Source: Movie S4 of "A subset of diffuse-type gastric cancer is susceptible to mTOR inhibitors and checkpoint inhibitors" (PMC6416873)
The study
The authors grow tumour-initiating cells from patient-derived xenografts of human diffuse-type and mixed-type gastric cancers in primary culture, describe how they grow, and test drugs on them. Established human gastric cancer cell lines are cultured for comparison.

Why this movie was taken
It is part of the basic description of how the cells look in culture. It shows MKN45, an established human line that the paper describes as coming from a diffuse-type gastric cancer; companion movies show the xenograft-derived cells and another line, NUGC-4. No drug treatment is mentioned. Single panel. No fluorescent marker or stain is described; the related still image is phase contrast, so the green is probably the colour of the illumination or a filter, not a reporter (not stated). Frame interval, duration, culture age and exact medium are not stated for this movie. No clock or scale bar is visible in the frames supplied; the caption refers to a figure for scale.

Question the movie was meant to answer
What form do MKN45 cells take in culture, how are they arranged, and does anything move?

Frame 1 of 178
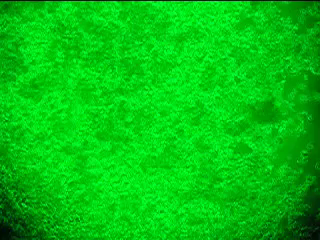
MKN45 is a human gastric cancer line described here as diffuse-type, filmed untreated as a reference for the xenograft-derived cells. Normal gastric epithelial cells hold together through E-cadherin, which is anchored by catenins to the actin cytoskeleton, and they grip the matrix beneath through integrins. Diffuse-type cancers commonly weaken the first of these, so their cells tend to scatter singly rather than build glands. In other work, MKN45 carries an E-cadherin mutation in the calcium-binding region and grows as a loosely adherent monolayer with poor cell–cell contact (PMC2362351, which classes its tumour as intestinal-type); it also has amplified MET (PMC11173193), a receptor that drives growth and motility. The movie asks which form the cells take here, how they are arranged, and whether they crawl, drift, divide or stay put.

At the start the culture appears crowded: fine, refractile texture, probably densely packed small cells, covers most of the field without visible glands, lumens or compact spheres. Toward one side the cover breaks up into smoother areas, perhaps cell-free, with short refractile arcs that could be the rims of single cells or small clusters. Compression also smooths texture, so these gaps need confirming. Individual outlines are not resolved, so neither attachment nor cell shape can be judged yet, and one frame cannot show movement.

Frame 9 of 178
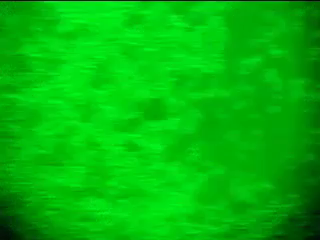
The MKN45 culture itself does not visibly rearrange. Its cover holds the same pattern from frame 1 to frame 6, with no cell seen crawling, dividing or detaching, although the unknown frame interval means slow crawling could go unseen. By frame 8 the whole field is sliding sideways and streaking: the largest dark patch and its smaller neighbours shift together, keeping their spacing, while the dark corners of the illumination stay put. That is the stage or dish being moved to show a new area, not cells migrating as a sheet or drifting in the medium.

The dark patches travel with the cells around them, so they are features of the culture or the dish rather than of the video. The area coming into view looks sparser, with separate bright patches on a smoother background, probably small groups of cells or single cells. Uneven cover like this would fit weak cell–cell adhesion, but uneven seeding or handling could produce it too. Motion blur hides cell shape, so rounded and spread cells cannot yet be told apart.

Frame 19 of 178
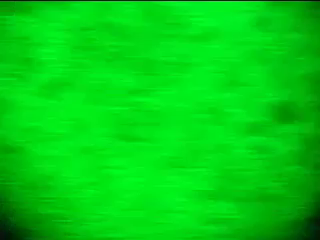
MKN45 cells take two arrangements here: a crowded, continuous cover, and beyond its ragged edge a scatter of single cells, short chains and small irregular clumps. With the stage at rest from about frame 11 to 17, this confirms the earlier guess about the sparse area. Many scattered cells appear as small bright rims or rings, the phase halo expected of rounded, thick cells rather than flat, spread ones. No glands, lumens or smooth compact spheres are visible. Loose clumps beside single cells suit weak E-cadherin adhesion, but the movie does not test this, and the abrupt edge could equally come from uneven seeding or lost cells.

During that pause the singles, clumps and carpet edge hold their positions relative to one another. The cells are therefore probably settled or lightly attached rather than drifting, though stillness over an unknown time cannot prove attachment or exclude slow crawling. The large dark patch inside the cover is darker than the bare ground beside it, so it is not simply a cell-free gap. By frame 19 the stage is moving again, in reverse, carrying the patch back across the field and returning to the crowded cover.

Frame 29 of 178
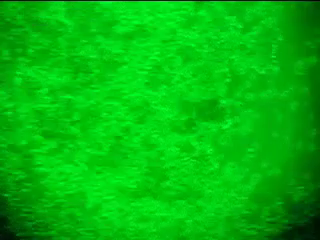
MKN45 cells in the interior of the crowded area form a nearly continuous, granular carpet, and its deep part stays still while the stage rests from about frame 21 to 26. Toward the side nearest the margin the carpet is not quite fixed: it rocks back and forth by up to about a tenth of a cell width before settling. No cell is seen crawling, rounding up to divide or lifting off. The rocking is shared by neighbouring cells and reverses between frames, so it is passive, probably the medium still swinging after the stop. The grains are about half as wide as the isolated rounded cells seen earlier, so they are probably bright halos at cell edges rather than whole cells. In other work, amplified MET can signal without added ligand, and such growth drive could help fill the dish despite weak E-cadherin adhesion; dense seeding would look the same.

By frame 29 the stage is travelling back toward the sparse area. The large dark patch returns with its smaller neighbour beside it and scattered cells beyond the ragged edge, so the broad arrangement has survived the stage movements.

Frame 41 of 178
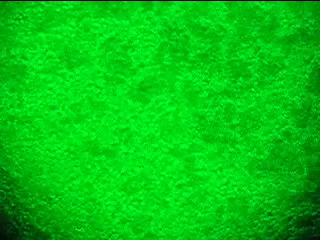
The margin of the MKN45 carpet sways. While the stage rests from about frame 31 to 37, the blunt corner and the sheet behind it swing back and forth together by about a third of a cell width, die down and return to the same place. The scattered cells, the ring-like clump and the base of the short chain beside the carpet barely move. The stretch is widest at the free edge and fades over roughly a dozen cell widths into still carpet. This part of the sheet is probably held at its rear and only loosely gripped beneath, so the medium, still swinging after the stop, waves it like a frond. The dark patch swings too, so it belongs to the cell layer or sits on it and is not a mark on the dish.

For the sheet to swing as one and recoil, its cells must hold to each other, despite this line's defective E-cadherin. Residual junctions or secreted matrix could do this. No cell is seen leaving, joining or dividing, and no actin-driven protrusion is resolved. By frame 39 the stage is moving, and by frame 41 it has returned to the crowded interior.

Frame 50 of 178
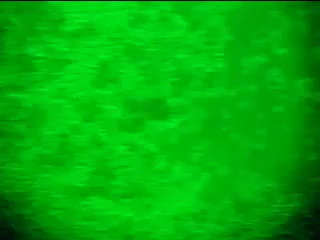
The crowded MKN45 carpet does not behave as one block. From about frame 42 to 47 its deep part holds still, while the side nearest the free margin rocks back and forth by roughly a fifth of a cell width and then settles. No cell is seen crawling, dividing or lifting off. The texture sharpens slightly, but this is video compression recovering after the move, not cells rounding up.

The rocking reverses from frame to frame and neighbouring cells share it, so it is the loosely held part of the sheet being pushed by the swinging medium, as at the margin in the last pause. Crawling cells would move independently and would not reverse together. The still part is probably anchored to the dish through integrins, or hemmed in by anchored neighbours. In other epithelia, crowding can jam cells so that neighbours block each other's movement, but that would not explain why the scattered cells with free space also held their positions earlier; the clip is more likely too short to reveal crawling.

By frame 49 the stage is moving again, and by frame 50 the dark patch, ragged margin and scattered cells beyond it are back.

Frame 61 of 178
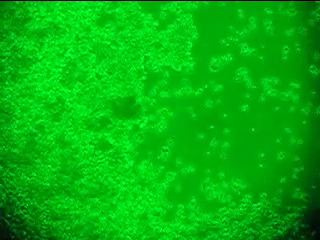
The free part of the MKN45 carpet swings again, while the cells on the nearly bare ground stay put. After the stage stops, from about frame 52 to 59, the blunt corner and the sheet behind it move back and forth by about a third of a cell width relative to the scattered cells, with shrinking swings. The dark patch moves with the sheet. The outward chain, the ring-shaped clump and the rounded singles hold within a small fraction of a cell width. The singles therefore grip the dish more directly than this part of the sheet does, and the sheet's cells are carried by one another. No cell is seen crawling, dividing, joining or leaving.

A bright speck much smaller than a cell, over the bare ground near the margin, swings further than the sheet, by about a cell width, and comes back. It could be a fragment of a dead cell or debris. The hazier clumps may sit slightly higher, perhaps piled or loosely attached. Normal epithelial cells often die when they lose anchorage to the matrix, whereas many cancer cells resist this, so loosely held or rounded MKN45 cells could be alive, but outlines alone cannot establish viability.

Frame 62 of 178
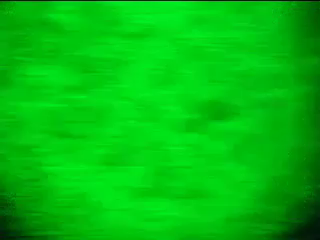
The MKN45 cells show no visible change of their own between these two frames: the stage has started moving again, bringing the crowded carpet back across the field. The dark patch and its smaller neighbour shift together with their spacing kept, while the cells around them streak along the same line. Crawling cells would not all take the same step at once.

The abrupt move probably also sets the medium moving over the cells. Cells gripping the dish through integrins should resist that flow, cells merely resting on the bottom could roll or lift, and a sheet held only in places could bend and recoil, as the carpet's free margin did in the last pause. Blur now hides any such bending. The carpet has not visibly broken up, so its cells stay joined through the jolt. Separating attached cells from swaying ones has to wait until the margin is next seen at rest.

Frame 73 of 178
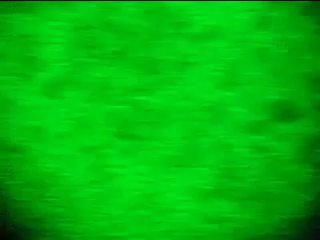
The MKN45 carpet comes through another move intact. From about frame 65 to 71 its deep part is still, while the side nearest the free margin rocks by up to roughly a tenth of a cell width and settles. The moments just after the stop are informative, because medium set swirling by the stage should carry any unattached cells onward and bend any loosely held sheet. None is seen gliding over the carpet, which suggests few loose cells here, although a floating cell could be hard to pick out against such a granular background or lie out of focus. The rocking edge shows that the second response, bending, does occur. No cell is seen crawling, rounding up, dividing or lifting off.

The carpet is not uniform. It is densest in the interior and more broken by smoother patches on the side that rocks, where cells may be fewer, flatter or less firmly anchored. Patches that neither close nor widen give no sign of active spreading or loss during this short view. By frame 73 the stage is moving again, and the large dark patch and its smaller neighbour re-enter with their spacing kept.

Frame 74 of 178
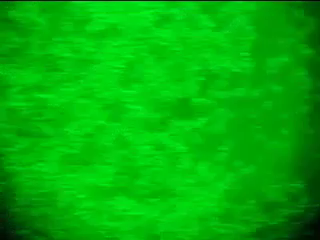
The MKN45 cells do not visibly rearrange in this step; the stage is still carrying them. The large dark patch and its smaller neighbour move together across the field, while the carpet's ragged margin and the scattered clumps beyond it come back into view.

The clumps reappear on the nearly bare ground outside the margin, so the sparse area has not visibly been swept clean by the repeated moves. That fits cells held at least lightly to the dish, probably through integrins, even where few neighbours could support them. It remains weak evidence: settled cells can also ride along with the dish, and blur prevents matching individual cells to their earlier positions. The next pause will show whether the same chain and rounded singles are still in place.

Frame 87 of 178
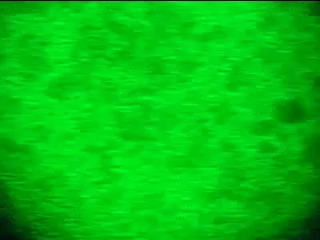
The scattered MKN45 cells pass the test set by the last note, and the carpet's free margin again does not stay still. When the stage rests from about frame 76 to 84, the short outward chain, the ring-shaped clump off the carpet's corner and the rounded singles are back in the same arrangement and hold it. Loose cells should shift relative to one another when the medium is jolted repeatedly, so most are probably attached, by integrins or weaker surface contacts, while staying rounded. Adhesion and spreading are separable: spreading also needs actin to push the edge outward, and no broad flat skirt is resolved around these cells.

The sheet behind the blunt corner, with its dark patch, rocks by about an eighth of a cell width and settles. A small speck over the bare ground swings with it in step, over most of a cell width, and returns to the same spot among its neighbours as in the earlier pause. Free debris should not come back after such long moves, so the speck is probably tethered. No crawling, division or loss is seen. By frame 87 the stage is returning to the crowded interior.

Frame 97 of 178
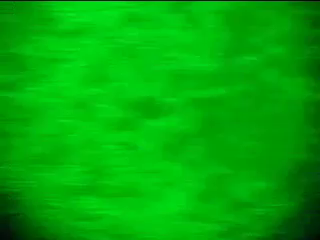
The MKN45 carpet is nearly still while the stage rests in the crowded interior, from about frame 89 to 95. Its deep part does not move, and only the side nearest the free margin rocks, by about a tenth of a cell width at most. No cell is seen dividing, crawling or lifting off. Some dim patches still carry faint grain, so they are probably thinner or flatter parts of the cell layer rather than holes.

The lack of visible divisions says little about growth. In other cultured human lines, only a few percent of cells are in mitosis at once, and each mitosis takes roughly an hour. Cells that are already rounded would also hide the rounding that normally marks entry into mitosis. A short recording would therefore look static even if the cells were cycling actively; swinging medium usually calms within seconds, so each pause is probably only seconds long.

By frame 97 the stage is carrying the dark patch and its smaller neighbour back across the field, with smoother, sparsely covered ground following. Blur prevents any new test of attachment there.

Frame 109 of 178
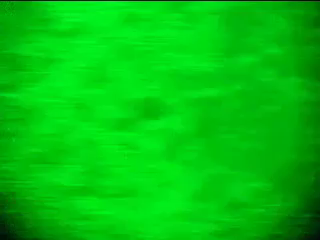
The MKN45 carpet makes its largest swing so far. From about frame 99 to 105 the sheet behind the blunt corner moves back and forth by half a cell width or more relative to the scattered cells. It draws back in frame 100, so that bare ground opens beside the base of the outward chain, and returns in 101, then makes smaller swings until it rests where it began. The chain, the ring-shaped clump and the rounded scattered cells barely move. The sheet is therefore flexible, cohesive and loosely held beneath, anchored toward the rear and at the frayed border, like a frond in water. Its recoil without tearing means its cells are joined to one another, although in other work MKN45 cells in suspension failed to aggregate through calcium-dependent adhesion (PMC2362351). Other junctions, or matrix between cells, could hold the sheet.

The dark patch swings with the sheet and briefly shrinks when the sheet draws back, which suggests something soft or raised. Specks smaller than cells swing over one to two cell widths in step with the sheet, then return to the same spots, so they are probably tethered rather than free debris. None of this is active motility. No cell is seen dividing or detaching. By frame 109 the stage is moving again.

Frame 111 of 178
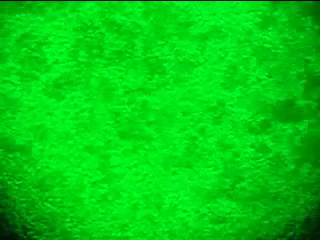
The MKN45 cells show no visible rearrangement of their own. The stage brings the crowded interior back and slows sharply by frame 111, when the carpet's grain starts to reappear, still streaked along the direction of travel. The dark patch and its smaller neighbour keep their spacing through the slowing. Since the patch swung with the sheet in the last pause, it is held in or on the cell layer; a pile of cells, a fold or stuck debris all remain possible, but not a mark on the plastic.

The carpet returns without an obvious tear or new bare area, so the bending seen in the last pause has not broken it. Two kinds of hold seem to share the work: isolated cells that stayed put must each grip the dish, whereas the swaying part of the sheet must rely largely on bonds between its cells, with anchorage only in places. With E-cadherin known from other work to be defective in this line, what supplies those bonds is uncertain. Residual blur still hides cell shape and any loose cells.

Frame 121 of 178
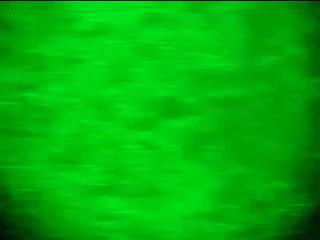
The MKN45 carpet settles after the move: from about frame 112 to 119 its deep part is still, while the side nearest the free margin rocks by about a seventh of a cell width, with smaller swings each time. No cell is seen crawling, dividing or lifting off.

This rest shows the dark patch clearly. It rocks with the cells around it, keeps its size and soft outline, and its interior lacks the grain of the surrounding cells, unlike the thinner patches that still carry some. A pile of cells or a fold of the sheet is possible, since many cancer cells keep growing over one another where normal epithelium would stop, and a thick heap would scatter light and sit out of focus. Debris stuck to the layer could look the same. A fluid-filled dome, as some epithelia raise by pumping ions and water beneath a sealed sheet, is less likely given this line's defective E-cadherin.

By frame 121 the stage is moving again, carrying the patch across the field with sparser ground following.

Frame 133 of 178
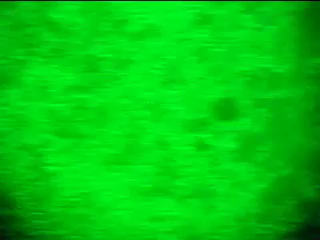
The free part of the MKN45 carpet swings strongly again when the stage stops, while the isolated cells hold. From about frame 123 to 130 the sheet behind the blunt corner moves back and forth by about half a cell width relative to the scattered cells, carrying the dark patch, then nears rest. The outward chain, the ring-shaped clump and the scattered cells return in the same layout. None is seen crawling, dividing or detaching.

The margin has two forms, and they differ in hold. Beside the blunt corner the carpet ends almost straight, and this part sways. Its frayed border, which breaks into small islands grading into scattered cells, hardly moves. Islands could form when daughter cells stay near each other after division and grip the dish as they grow. The straight, swaying edge fits a sheet that has partly lifted or lost a piece, though uneven seeding could also leave a straight edge; the movie shows neither origin.

Specks over the bare ground differ too: one stays fixed, while others swing in step with the sheet and return to the same spots as in earlier pauses, as if tethered. By frame 133 the stage is returning toward the crowded interior.

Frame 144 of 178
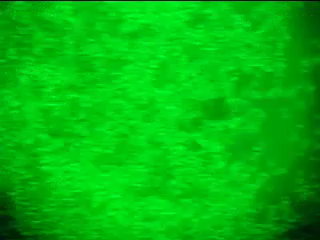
The MKN45 carpet rocks at its free side through another rest in the crowded interior, from about frame 135 to 142. Its deep part keeps its place, but toward the margin the sheet and its dark patch swing by up to a third of a cell width at the very edge, with shrinking steps. No cell is seen crawling, dividing or lifting off. The repeated moves have not visibly frayed or torn the layer, so the bonds between its cells outlast the bending.

A faint ring beside the dark patch, where the carpet meets bare ground, moves little during this rocking, so it probably sits on the dish. It is a different body from the ring-shaped clump off the blunt corner. Diffuse-type tumours can contain signet-ring cells, whose mucin store pushes the nucleus aside, but this ring is only about as wide as the isolated rounded cells, so one ordinary rounded cell with a phase halo is the simplest reading. No stain here tests for mucin.

By frame 144 the stage is moving again, bringing the sparse ground back while blur hides single cells.

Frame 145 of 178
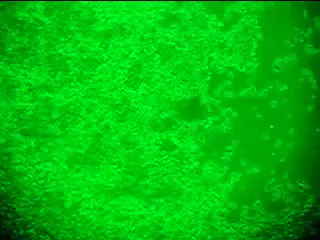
The MKN45 cells show no rearrangement of their own as the stage slows sharply and the carpet's margin comes back into focus. The blunt corner, the frayed border, the dark patch and the scattered rounded cells reappear in their familiar layout, so another jolt has neither cleared the bare ground nor displaced the sheet. A sheet that swings yet comes back to the same outline is elastic and held at its base, not sliding freely.

The ring-shaped clump lies just off the blunt corner and is about twice as wide as the isolated rounded cells near it, and longer still. By this comparison it is more likely a small group of cells than one signet-ring cell, though a swollen cell or debris remains possible. In the swings seen so far it moved little with the sheet, so it is probably attached to the dish rather than to the carpet. Slight residual streaking limits finer judgement of shape.

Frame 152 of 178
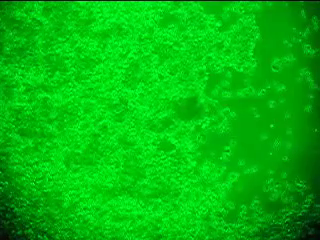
The MKN45 sheet makes a last, small swing and comes to rest. As the stage settles, the part behind the blunt corner, with its dark patch, rocks by about a seventh of a cell width, and up to a fifth in places, dying away by about frame 149 to 152, while the outward chain and rounded singles hold. A tiny bright body over the bare ground swings with the sheet in the same sense, by most of a cell width, and stops at the spot it occupied in earlier pauses. Its reversal and exact return fit a small cell or fragment held on a thin tether rather than free debris or crawling, although no tether is resolved.

With the blur gone, the ring-shaped clump shows a dark-centred ring at one end of a short, irregular tail of bright bodies. The ring is probably one large or swollen cell, or a tight pair, within a small group. Such a group could be daughter cells that stayed together or cells that settled together. No division or detachment is seen.

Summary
MKN45 cells form a crowded, granular carpet that ends abruptly beside nearly bare ground, where single rounded cells, short chains and small clumps sit apart. The carpet is not fixed all over. After most stops of the stage or dish, the sheet behind its blunt corner sways back and forth together, most strongly near the free edge, then settles in its original place. The scattered cells beside it barely move. Part of the sheet is therefore loosely held beneath and joined cell to cell, like a frond anchored at its base.

Relative to the scattered cells, the sway was about a third of a cell width (frames 31–37, 52–59), an eighth (76–84), and half or more (99–105, 123–130). Its last, small swing died away by about frame 152, and the view then stayed still to frame 178. At rests in the interior (21–26, 42–47, 65–71, 89–95, 112–119, 135–142), only the side nearest the margin rocked. No sway was detected at frames 1–6 or 11–17. Specks smaller than cells swung further and returned to the same spots, as if tethered. No cell was seen crawling, dividing or detaching, and the unknown frame interval means slow behaviour could be missed.

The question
The movie answers much of it. On arrangement, it shows a continuous carpet with a straight edge in one place and frayed islands in another, plus scattered singles and clumps, without visible glands or compact spheres. On form, the scattered cells look rounded and thick, but cells inside the carpet are not resolved. On movement, the large shifts belong to the stage or dish, while the sway belongs to the culture: it varies across one frame and reverses in step with the specks, so the swinging medium probably drives it. By the same measure, a companion NUGC-4 field hardly swayed under similar jolts, whereas parts of the xenograft-derived HGC-3 culture did, so jolting alone does not create the effect. The captions of the companion movies call such growth kelp-like structures. Crawling and division cannot be excluded.

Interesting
1. The sheet holds together while swaying, although in other work MKN45 has mutated E-cadherin, still at the membrane, and showed no calcium-dependent aggregation (PMC2362351). Other junctions, secreted matrix or simple entanglement could supply the hold. I am confident of the sway, not of the bond. Removing calcium, blocking N-cadherin, or digesting matrix while jolting the dish would test it.

2. The straight edge sways while the frayed border and isolated cells do not. The straight part may have partly lifted from the dish, or grown outward over it without gripping. Confidence is low. Side-view imaging, with paxillin staining to map attachment, would separate these.

3. A dark, grainless patch beside the margin persists throughout, swings with the sheet and briefly shrinks in strong swings (frames 100, 124). It is not a mark on the dish. It could be a pile of cells, a fold or stuck debris; focusing through it with nuclear and viability stains would show which.

